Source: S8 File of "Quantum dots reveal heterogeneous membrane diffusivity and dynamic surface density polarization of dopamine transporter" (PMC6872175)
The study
The authors track single quantum dots (Qdots) bound to the dopamine transporter (DAT), a membrane protein that takes up dopamine, at the surface of live cultured cells, and ask how it moves and where it resides in the plasma membrane.

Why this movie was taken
To follow individual tagged transporters near a cell edge, together with the overall transporter distribution. Live HEK-293T cells express wild-type DAT fused to RFP and an HA tag. RFP reports where the transporter is; it appears to be the red signal. The small yellow-green spots are presumably Qdots (605 nm emission) on surface transporters; the paper does not state the display colours or which ligand linked the Qdots here. Single panel, spinning disk confocal, no drug treatment mentioned. The caption gives 10 Hz for 1 min, but the file has 331 frames (about 33 s at 10 Hz), so the duration is uncertain. No clock or scale bar is visible; other panels in the paper use 0.22 µm per pixel, unconfirmed here.

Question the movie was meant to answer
How do individual tagged transporters move over time, and does their motion depend on where they are in the membrane?

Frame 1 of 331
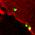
The dopamine transporter (DAT) is a twelve-helix membrane protein that uses the sodium gradient to pull dopamine into cells; in neurons this ends dopamine signalling. Here, HEK-293T cells, which are not dopamine neurons, make it as an RFP fusion. RFP reports the whole DAT pool, at the surface and inside the cell, while each Qdot presumably marks one or a few surface transporters. A membrane protein can diffuse freely, or be slowed by cytoskeletal tethers, lipid or protein domains, or curved membrane, so following Qdots against the RFP map asks whether location sets mobility.

At the start, DAT lies unevenly along the cell margin: RFP is weak over the cell body but concentrates in a thin line and brighter patches at the edge. These patches could be DAT-rich membrane such as ruffles or protrusions, though membrane seen edge-on or folded would also look brighter. Three Qdot-tagged spots stand out. Two sit on the margin, one of them touching a bright RFP patch, and the third lies slightly inside the edge, probably on the flatter cell surface. A single frame cannot show whether any is mobile or confined, or whether a spot holds one Qdot or several.

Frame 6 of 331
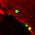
The transporter inside the cell edge is moving while the two at the margin stay almost in place, the first hint that mobility differs with location. The inner Qdot shifts by a little less than its own width, roughly parallel to the margin and toward the other two. Most of this comes in a short burst, with little net movement before or after, as expected for a membrane protein jostled by lipids and neighbouring proteins. Carriage by flowing membrane or cortical actin is still possible, since five steps are too few to tell a random walk from drift.

The margin Qdots only jitter about fixed positions, and the brighter one keeps touching its DAT-rich patch. Because they hold still while the inner spot moves, its shift is not movement of the whole cell or stage. The margin transporters may be confined by curved membrane or tethers, but movement up or down a steep edge would also be hard to see in this view.

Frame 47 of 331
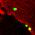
The inner transporter stops for about two seconds on the cell body and then moves off again, so something can hold DAT there too, only temporarily. Its Qdot first moves toward the margin pair, then stays in one spot for nearly twenty frames, with scatter as small as that of the margin Qdots. It then retraces its path and continues past its starting point, the last step also taking it a little farther from the edge. A free random walk with its usual steps would be very unlikely to stand this still for so long, so brief trapping is the better reading, probably by cortical actin, a lipid or protein domain, or a neighbouring protein. The reversal argues against carriage by a steady membrane flow. The whole excursion is only about one spot width.

The spot's two-toned look at the end probably reflects offset colour layers, so it is not evidence of a second transporter. The two margin Qdots still only jitter in place, so the contrast remains, but stillness is not confined to the margin. RFP shows no redistribution of DAT; its small patchy changes near the Qdot are probably image encoding. Three Qdots still cannot show whether the margin itself confines DAT.

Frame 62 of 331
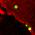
The inner transporter now moves farther onto the cell body, so it explores the membrane in two dimensions and is not limited to a track along the margin. For most of the interval its Qdot shifts back and forth by only part of its width. In the last few frames it then moves about two-thirds of a width away from the edge. This time it never stands as still as in its earlier two-second arrest, so the slow stretch followed by a longer run could be chance in a random walk. The run is too short to exclude a short pull by moving membrane.

Both margin Qdots remain put, so whole-cell movement does not explain the run. The dimmer one goes nearly dark for two frames early on and returns at the same site while its neighbour stays bright, which fits Qdot blinking better than a change of focus or loss of the transporter; its smaller look at the end is probably more of the same. The RFP map shows no redistribution of the DAT pool.

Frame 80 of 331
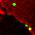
The inner transporter again dwells in a small area and then moves quickly across the cell body. Its Qdot wanders by only a fraction of its width for about two-thirds of the interval, then shifts about two-thirds of a width farther from the edge within three frames, and ends with a smaller step away from the margin pair. A second pause-and-run fits brief trapping and release, probably by cortical actin or neighbouring proteins, but a random walk also produces such bursts. Two successive runs inward make a local membrane pull worth keeping in mind.

The margin Qdots hold their positions throughout, so the contrast in mobility persists. The dimmer one regains its size and shrinks again within a few frames, so its earlier shrinkage was fluctuation, not loss of the transporter. The reddish rim of the brighter one could be its own emission overlapping RFP, so the DAT-rich patch I described there is less certain.

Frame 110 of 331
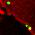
The inner transporter makes its largest excursion yet, about one and a half spot widths away from the margin pair and roughly parallel to the cell edge. Its Qdot covers about one width in the first few frames, turns partly back while moving farther onto the cell body, resumes its course, and finally turns toward the edge. These turns fit a random walk and weaken the idea of a steady inward membrane pull. This time there is no clear long dwell before the fast step, so the pause-and-run pattern is not regular. Part of the spot leaves the field midway, so those positions are less exact.

The transporter now lies among uneven RFP signal on the same side as the large DAT-rich patch but is still far from joining it. The RFP map shows no redistribution of DAT; the faint changes close to the Qdot are probably image encoding. Both margin Qdots still only jitter, so the mobility contrast holds. Confinement and hidden vertical motion remain possible explanations.

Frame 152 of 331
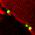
The inner transporter crosses from the cell body to within about one spot width of the margin, so the membrane near the edge and the flatter surface are connected for at least this molecule. Its Qdot travels nearly two and a half spot widths, the largest net move so far. It first shifts toward the edge, pauses there with a small step sideways, then covers about one width within seven frames and continues edgeward in smaller steps. Unequal steps and a sideways detour are still compatible with random diffusion, though the overall edgeward direction leaves room for a local membrane pull.

The transporter ends beside the large DAT-rich patch, separated from it by a small RFP-poor gap and not inside it. This sets up a useful test: if curved edge membrane or tethers hold DAT, this Qdot should now slow. Its edgeward advance has already stopped in the last five frames, with only a small sideways shift toward the patch, but five frames are too few to call it captured. The margin pair continues only to jitter, and the RFP map is unchanged.

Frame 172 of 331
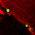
The mobile transporter slows sharply beside the large DAT-rich patch, as expected if membrane near the edge holds DAT, but it does not join the patch. Its Qdot stays in place for about ten frames, shifts roughly a third of a width back toward the cell body, then stays nearly still. Its steps between frames fall from about a sixth of a spot width to roughly the jitter of the fixed margin Qdots. A continued edgeward pull is now less likely. The hold is not specific to the edge, because this molecule also stopped for about two seconds on the flatter surface.

The brighter margin Qdot loses signal in stages: it weakens over about ten frames, goes almost dark at the end, and its dimmer neighbour persists. Blinking is the likeliest cause, and the intermediate level suggests that this spot may carry more than one Qdot; detachment or movement out of focus remains possible. RFP-like signal remains at its site, giving some support to a DAT-rich patch there, unless it is residual Qdot emission.

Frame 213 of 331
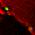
The mobile transporter is held beside the large DAT-rich patch for about 39 frames more, close to six seconds since it arrived, then slips away from that spot, so the hold is temporary. A free random walk with its earlier steps would very rarely stay this local for so long, so trapping near the edge is the better reading, perhaps by curved membrane, cortical actin or neighbouring proteins. The movement that remains runs mainly along the rim of the RFP-poor gap beside the patch, hardly across it. In the last two frames the Qdot shifts about half a width farther along that rim, away from the margin pair and the lower edge but not away from the patch. It has changed position without clearly escaping to the open cell body, and it never entered the patch.

The brighter margin Qdot partly recovers at the same site, then dims again, which favours blinking over detachment. Its dimmer neighbour holds position until its signal disappears in the last two frames. Blinking is likely there too, though a focus change is possible; so short a gap cannot show release or internalization. RFP-like signal persists at the brighter Qdot's site, strengthening the case for a DAT-rich patch, although residual Qdot emission could contribute.

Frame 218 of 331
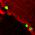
Both margin transporters are still at the cell edge: their Qdots reappear at their old sites, which argues against detachment or internalization. The neighbour that was dimmer has been dark for three frames and now gives the stronger signal, while the other recovers only partly and then fades a little again. Blinking fits their separate losses, but the return of both in the same frame leaves a brief shared change of focus possible. RFP along the adjacent edge strengthens in that frame too, but it rises and falls with the Qdot signal beside it and the empty background also changes, so this is probably image encoding and no evidence for refocusing.

The mobile transporter jitters for four frames, then steps about a third of a spot width farther onto the cell body. It is still beside the gap next to the DAT-rich patch, so it is slowed and near the edge rather than gone from it. The margin pair's return to the same sites preserves the mobility contrast, but still cannot separate trapping from hidden vertical motion.

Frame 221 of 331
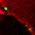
The margin transporters' Qdots go dark at different times, which fits blinking better than a shared focus shift. The one at the RFP-rich spot on the margin loses its Qdot signal first, while its left-hand neighbour stays bright in place for two more frames and then drops abruptly to a faint remnant. The all-or-none loss of the left-hand one is what a single Qdot would show; its neighbour, which has faded through several levels, may carry more than one. The loss need not mean detachment or internalization. The signal left at the RFP-rich spot is still either local DAT-RFP or residual Qdot emission.

The mobile transporter pauses for one frame, then moves about a third of a spot width back toward the edge, ending closer to the gap beside the DAT-rich patch than before. It has therefore not left the edge region. Reversing within a few frames is what a random walk in a small area would do, and it argues against a steady pull onto the cell body, but it does not show recapture by the DAT-rich patch.

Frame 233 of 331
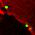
The mobile transporter stays in a small area beside the DAT-rich patch for most of this interval, then turns away from the edge, so its earlier step edgeward did not lead to entry into the patch. Its Qdot creeps by only a fraction of its width for about ten frames, at its closest to the patch so far, then covers roughly a third of a spot width within the last two, for a net shift of nearly half a width onto the cell body. Its steps here are larger than during the long hold but smaller than on the open surface, and it keeps returning to the same small area. That fits weak confinement, perhaps by cortical actin, curved membrane or neighbouring proteins; the final step alone does not show release.

At the margin, the left-hand neighbour's Qdot nearly vanishes, returns brightly, drops out, and returns once more, always at the same site. It is bright while the mobile Qdot is at its dimmest, and dark earlier while that one is bright, which favours independent blinking over a shared focus change. The transporter therefore very probably stayed put. The other margin Qdot does not clearly recover, yet RFP-like signal at its site persists, making local DAT-RFP the likelier source.

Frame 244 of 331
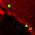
The mobile transporter moves farther from the DAT-rich patch, which strengthens the case that any slowing there is reversible. Its Qdot shifts about 0.4 spot widths onto the cell body within two frames, lingers, then makes a similar quick step roughly parallel to the edge, toward the margin pair. The net move is about 0.8 widths. Two short steps in different directions around a pause fit a random walk, with or without brief trapping by actin or neighbouring proteins.

During the pause the Qdot fades to a faint remnant, then recovers fully along the same path. Its signal drops while the left-hand margin Qdot stays bright, so blinking is likelier than a shared loss of focus or internalization, and the spot probably carries one or very few Qdots. The pause itself is less certain, because positions are poorly defined while the signal is faint.

That margin transporter still only jitters in place, preserving the mobility contrast. Its neighbour's Qdot does not clearly return, though RFP-like signal persists there.

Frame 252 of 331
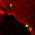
The mobile transporter keeps wandering over the cell body and ends farther from the large DAT-rich patch, with no sign of recapture. Its Qdot moves about half a spot width inward over three frames, gives almost all of that back in the next two, then takes a step of roughly 0.4 widths inward and toward the margin pair. The quick reversal fits a random walk better than a steady membrane pull. The Qdot dims at the end and partly recovers while the left-hand margin Qdot stays bright, so blinking is again likely.

That margin Qdot, similarly bright, shifts by only about a tenth of its width, so localization error or whole-cell drift cannot explain the mobile one's steps. I gave hidden vertical motion too much weight earlier: a steep edge would not hide movement along the margin, and this transporter makes almost none. Local confinement, probably by tethers or curved membrane, is now the better explanation. Its neighbour shows only persistent RFP-like signal.

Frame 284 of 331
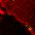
The mobile transporter makes a long, uneven excursion onto the cell body, so nothing near the edge now holds it. Its Qdot shifts about 0.4 spot widths parallel to the margin, pauses, moves inward by about half a width, slips slightly back, then continues inward until only a faint remnant remains at the border of the view. The visible net move is about one and a half widths, mostly away from the edge. Its earlier, longer run went the opposite way, so free diffusion fits better than one steady membrane flow, although a brief local pull is possible. The final dimming is mainly the molecule leaving the view, perhaps with blinking; it is not evidence of internalization.

The left-hand margin transporter stays at its site throughout, strengthening the case for local confinement. Its Qdot fades and recovers while the mobile one is bright, as independent blinking would produce, then fades again. RFP-like signal persists at its neighbour's site even when the Qdot part there falls to background, so local DAT-RFP is its likely source.

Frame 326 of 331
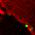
The left-hand margin transporter is still held at its original site near the end of the movie. Its Qdot goes dark for a little over a second, then returns brightly at the same place and stays there, shifting by less than a tenth of its width. Blinking explains the gap, and the unchanged position again favours local confinement. With the Qdots dark, RFP signal at its site shows that the spot sits on the outer flank of the DAT-rich margin, not clearly beyond it. Curved edge membrane could therefore hold it, although a Qdot stuck to the coverslip just under the edge would look the same.

The mobile transporter has left the view and does not return, which says nothing about internalization. Because it approached the edge, was held for some seconds and left again, closeness to the margin alone probably does not immobilize DAT for long; a specific site, tether or Qdot cross-linking may be needed.

The neighbour's Qdot signal flickers weakly above a steady RFP-like signal, so its site probably holds both local DAT-RFP and a Qdot that is mostly dark.

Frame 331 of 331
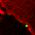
The left-hand margin transporter remains held at its site to the end, while its Qdot stays bright and jitters by only a small fraction of its width. At its neighbour's site the Qdot-like part of the signal persists for about two frames, then fades, leaving mainly RFP-like signal in the same place. This fits weak Qdot flicker over local DAT-RFP, so both probably contribute, although image encoding could produce part of the colour change.

Over the whole movie, one tagged transporter switched between free wandering and temporary stops, a two-second one on the cell body and a six-second one near the margin, while two at the edge never moved appreciably. DAT mobility therefore differs between molecules and over time in one molecule, probably with local membrane context such as curvature or tethering. Three spots cannot make this a rule about location, and a Qdot stuck to the coverslip or cross-linking several transporters could also look immobile. The RFP map hardly changed or faded at all, so it may be a single reference image; the stillness of the large DAT-rich patch is then uninformative. No tagged transporter was seen entering that patch, so whether it traps DAT remains untested here.

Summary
DAT is a membrane protein that can diffuse in the plasma membrane unless tethers, curvature or neighbouring proteins hold it. Times assume 10 Hz and are uncertain.

From 0 to 8 s (frames 1–80), one Qdot-tagged transporter wandered over the cell body and moved inward, apart from a stop of about 2 s (frames 11–29), while two at the margin only jittered. By 11 s (frame 110) it had moved along the edge, and by 15 s (frame 152) it lay near the margin beside a large DAT-rich patch. It was held there for about 6 s (frames 153–211), shifted half a spot width, stayed nearby for another 2 s, and moved away from about 23 s (frame 233). It left the view near 28 s (frame 284). Between stops, its changes of direction fit a random walk better than a steady membrane flow; the stops themselves are too still and too long for that walk.

Both margin Qdots dimmed or went dark at their sites, probably by blinking. One was still bright in place at 33 s (frame 331); the other faded in stages and gave way to local RFP signal.

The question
The movie answers this partly. Tagged transporters clearly differ in mobility: one moves by several spot widths (frames 1, 80, 110, 152 and 284), while the left-hand margin one keeps its site from frame 1 to frame 331. Because the mobile Qdot moves while the margin ones do not, whole-cell drift cannot explain the difference. If the scale is 0.22 µm per pixel, the mobile one diffuses at very roughly 0.1 µm²/s between stops, and over ten times slower while held near the edge.

Dependence on location is suggested but not established. The longest stop was near the edge (frames 153–211), but the same molecule also stopped on the cell body (frames 11–29) and later left the edge (frames 233–284). Closeness to the margin can therefore go with a temporary hold, but does not immobilize DAT permanently. In other HEK-293 work DAT is enriched in filopodia and cell edges, where membrane is highly curved [PMC5511133], so curvature is a plausible cause that this movie does not test. The mobile transporter never entered the DAT-rich patch. Three spots are too few, and sticking or cross-linking remains possible.

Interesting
1. The same transporter stopped and restarted, for about 2 s on the cell body and 6 s near the edge. In simulated free walks with its usual step size such still stretches were vanishingly rare, so temporary trapping is likely; confidence is moderate, and low for the mechanism. Compare dwell times near and far from the edge over many tracks, and repeat after actin disruption. In a companion movie from the same study, another Qdot moves in from the cell body and stays on a short stretch of edge beside a bright patch for most of a minute, so this may recur.

2. The two immobile Qdots may differ. One blinks on and off like a single Qdot on the outer flank of the RFP-marked margin; the other fades through several levels over a brighter RFP spot, perhaps several Qdots on DAT-rich membrane. Confidence in the positions is moderate, in the causes low. A membrane dye, cells without the Qdot's target and monovalent Qdots would help.

3. The RFP map hardly fades or changes in 33 s, apart from small changes next to the Qdots that look like image encoding. It is probably a single reference image, so the movie cannot say whether the large DAT-rich patch is stable, or whether the mobile transporter met it as it then was. Confidence is moderate. Record RFP and Qdots together over time, photobleach the patch, and image a neutral membrane marker alongside DAT.

